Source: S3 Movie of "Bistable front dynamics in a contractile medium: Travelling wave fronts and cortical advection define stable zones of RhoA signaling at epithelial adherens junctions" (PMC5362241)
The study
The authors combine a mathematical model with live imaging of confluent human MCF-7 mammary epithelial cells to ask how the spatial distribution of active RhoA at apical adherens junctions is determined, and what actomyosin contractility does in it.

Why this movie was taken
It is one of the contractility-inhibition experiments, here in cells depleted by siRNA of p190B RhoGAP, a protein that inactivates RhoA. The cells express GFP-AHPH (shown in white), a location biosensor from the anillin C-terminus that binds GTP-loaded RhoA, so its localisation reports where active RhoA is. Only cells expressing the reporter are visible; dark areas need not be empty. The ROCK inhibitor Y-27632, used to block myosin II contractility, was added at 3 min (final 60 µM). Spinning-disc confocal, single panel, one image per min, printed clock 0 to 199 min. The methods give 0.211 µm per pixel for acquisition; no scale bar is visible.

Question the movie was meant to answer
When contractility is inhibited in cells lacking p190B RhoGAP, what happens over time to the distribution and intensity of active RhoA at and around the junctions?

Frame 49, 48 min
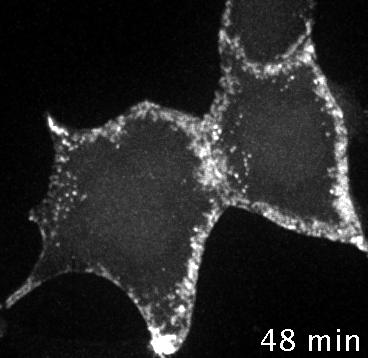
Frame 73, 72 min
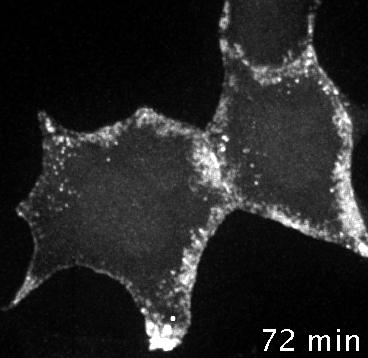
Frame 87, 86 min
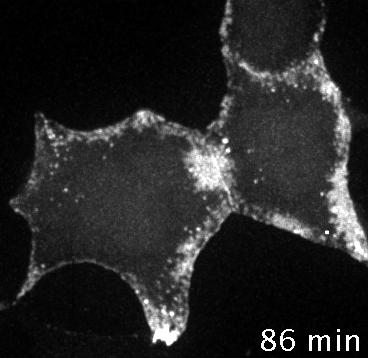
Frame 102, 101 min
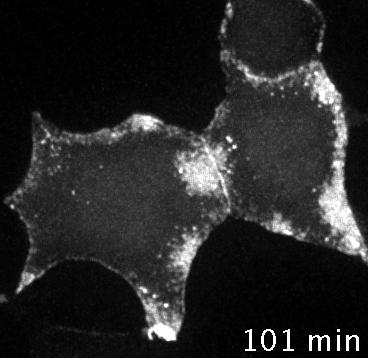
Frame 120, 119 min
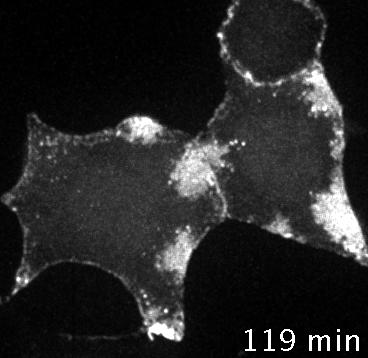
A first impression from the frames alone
Loose RhoA bands condense into several dense zones in two cells within about 20 min, more than an hour after ROCK inhibition. From 19 to 79 min the AHPH bands are loose and granular. Between about 79 and 101 min at least five separate zones in two cells become dense and compact while the borders between them thin. The shared-contact patch rounds up at about 85 min, the upper outer corner fills by about 90 min, and the dome, lower-right and lower-border patches are distinct by 101 min. The drug was added at 3 min, so the prompt broadening and this late condensation look like two processes. Inference: a slow shared variable, such as actin or myosin disassembly, GAP or GEF redistribution, or recovering contractility as the drug loses effect, may cross a threshold, or the cells may be coupled. A gradual trend that happens to become obvious here is the dull alternative.

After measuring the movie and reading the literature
Spread RhoA signal later gathers into dense patches
In one movie, more than an hour after a contraction-blocking drug had spread the active-RhoA signal into loose bands, the signal in two of three visible cells gathered into a few dense, lasting patches, at different times rather than all at once.

The tests that would decide cause cannot be run here: there is no second p190B-depleted movie, membrane marker, myosin readout or binding-mutant reporter. Several tests that could be run went against the original claim. In a blind search, none of five zones has a largest step beyond its own fluctuations at p<0.05, and clustering of steps in time is no better than chance (P 0.36). The two cells do not turn together: the left breaks at 80 min (74 at a higher threshold), the right at 66 or 52 min and more gradually.

What remains is a real late reorganisation in 2 of 3 visible cells of one movie. After Y-27632 the reporter spreads from thin lines into loose bands. In the left cell, the share of cortical signal in dense areas falls to 0.52 at 70 min, then climbs to 0.83 by 120 min, and a break fits far better than a line or smooth curve. In the right cell the share goes from about 0.65 at 60 min to 0.83 at 90. Four of six named zones show steep rises: shared contact at 81-83 min, upper outer corner at 86-88, lower-right border at 98-102, dome at 101-102. The right lower corner grows gradually and the lower-border patch is weak and transient. The right outer border thins mostly after 100 min. The third cell rounds and becomes punctate. Focus, drift, bleaching and repeated frames do not explain this.

Signal outside dense areas falls as zones grow, but covers only about a third of their gain, so simple sorting of a fixed pool is not enough. Recruitment of active RhoA or piling up of membrane would both add signal locally. Inward flow is seen at 2 of 5 zones.

The drug-treated movie with p190B present (S2) makes loose accumulations from about 28-45 min, yet its dense share falls throughout. Untreated S1 stays flat, and washout S4 narrows. This contrast is one movie against one.

The source paper reports only persistence and outward flux for this movie and shows it in none of the figures opened (1, 6-9). Its simulation clusters myosin, leaving RhoA uniform. Coexisting Rho-GTPase clusters are known in theory. What is left as new is late clustering of the RhoA reporter itself in two cells; its cause is untested.

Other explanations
1. Membrane or cortex geometry (folds, clustered microvilli, tilted lateral membrane, height change), about 30%. For: no membrane marker; net local gain rather than pure redistribution; a bright line separates from the contact patch near frame 76 with dotted texture; the top cell rounds from about 90 min; projection of S3 not stated. Against: cell area nearly constant from 80 to 120 min; dome and outer corners are away from the shared contact.
2. Residual or recovering contractility, about 15%. For: oblique border streaks; inward flow at lower-right (-0.31 px/min, -0.16 relative to its centre) and weakly at the dome (-0.08) at 78-102 min, i.e. 2 of 5 zones. Against: outward or near-zero flow at 3 of 5 zones; washout narrows bands instead.
3. Reporter partners other than RhoA (PI(4,5)P2, septins), about 10%. For: known domain biology; curls by the contact patch in frames 74-81. Against: RhoA-binding mutant AHPH localises differently in another epithelial line.
4. A purely gradual trend, about 10% overall: rejected for the left cell, not rejected for the right cell at threshold 120, accepted for the lower corner and lower border.
5. Focus, bleaching or display change, under 5%.

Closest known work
Nearest: PMC5362241 (opened; source). Same cells, drug and this very movie; reports persistence and outward flux, and simulates clusters of myosin with RhoA uniform. Left as new: in 2 cells the RhoA reporter itself later clusters.
PMC5916526 (opened): theory of Rho-GTPase clusters that compete or coexist when saturated; no epithelium or contractility block.
PMC9000090 (opened): RhoA plus active gel gives stable localised peaks at high active stress; here patches form under ROCK inhibition.
PMC11378911 (opened): Y-27632 gives slow, persistent rise in a Rho sensor, compatible with net gain; no condensation in passages read.
PMC8044225 (opened): EpCAM loss alters an AHPH-marked RhoA zone; different trigger.
PMC10659369 (opened, preprint): RhoGAP/RhoGEF dose switches cortical patterns in Drosophila; waves.
PMC8116050 (abstract only): number of polarity sites set by saturation in yeast.

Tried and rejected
Synchronous onset: not shown (scan P 0.36; different breaks in the two cells). My earlier claim of mostly redistribution: withdrawn, loss covers about a third of the gain. General inward flow: 2 of 5 zones. Focus jump, repeated frames, bleaching, saturation: no. Purely gradual trend: fails for the left cell and four zone fits, but not for the right cell at threshold 120 or for two zones. Literature searches on Y-27632 returned mostly unrelated work, so absence from print is weak evidence.

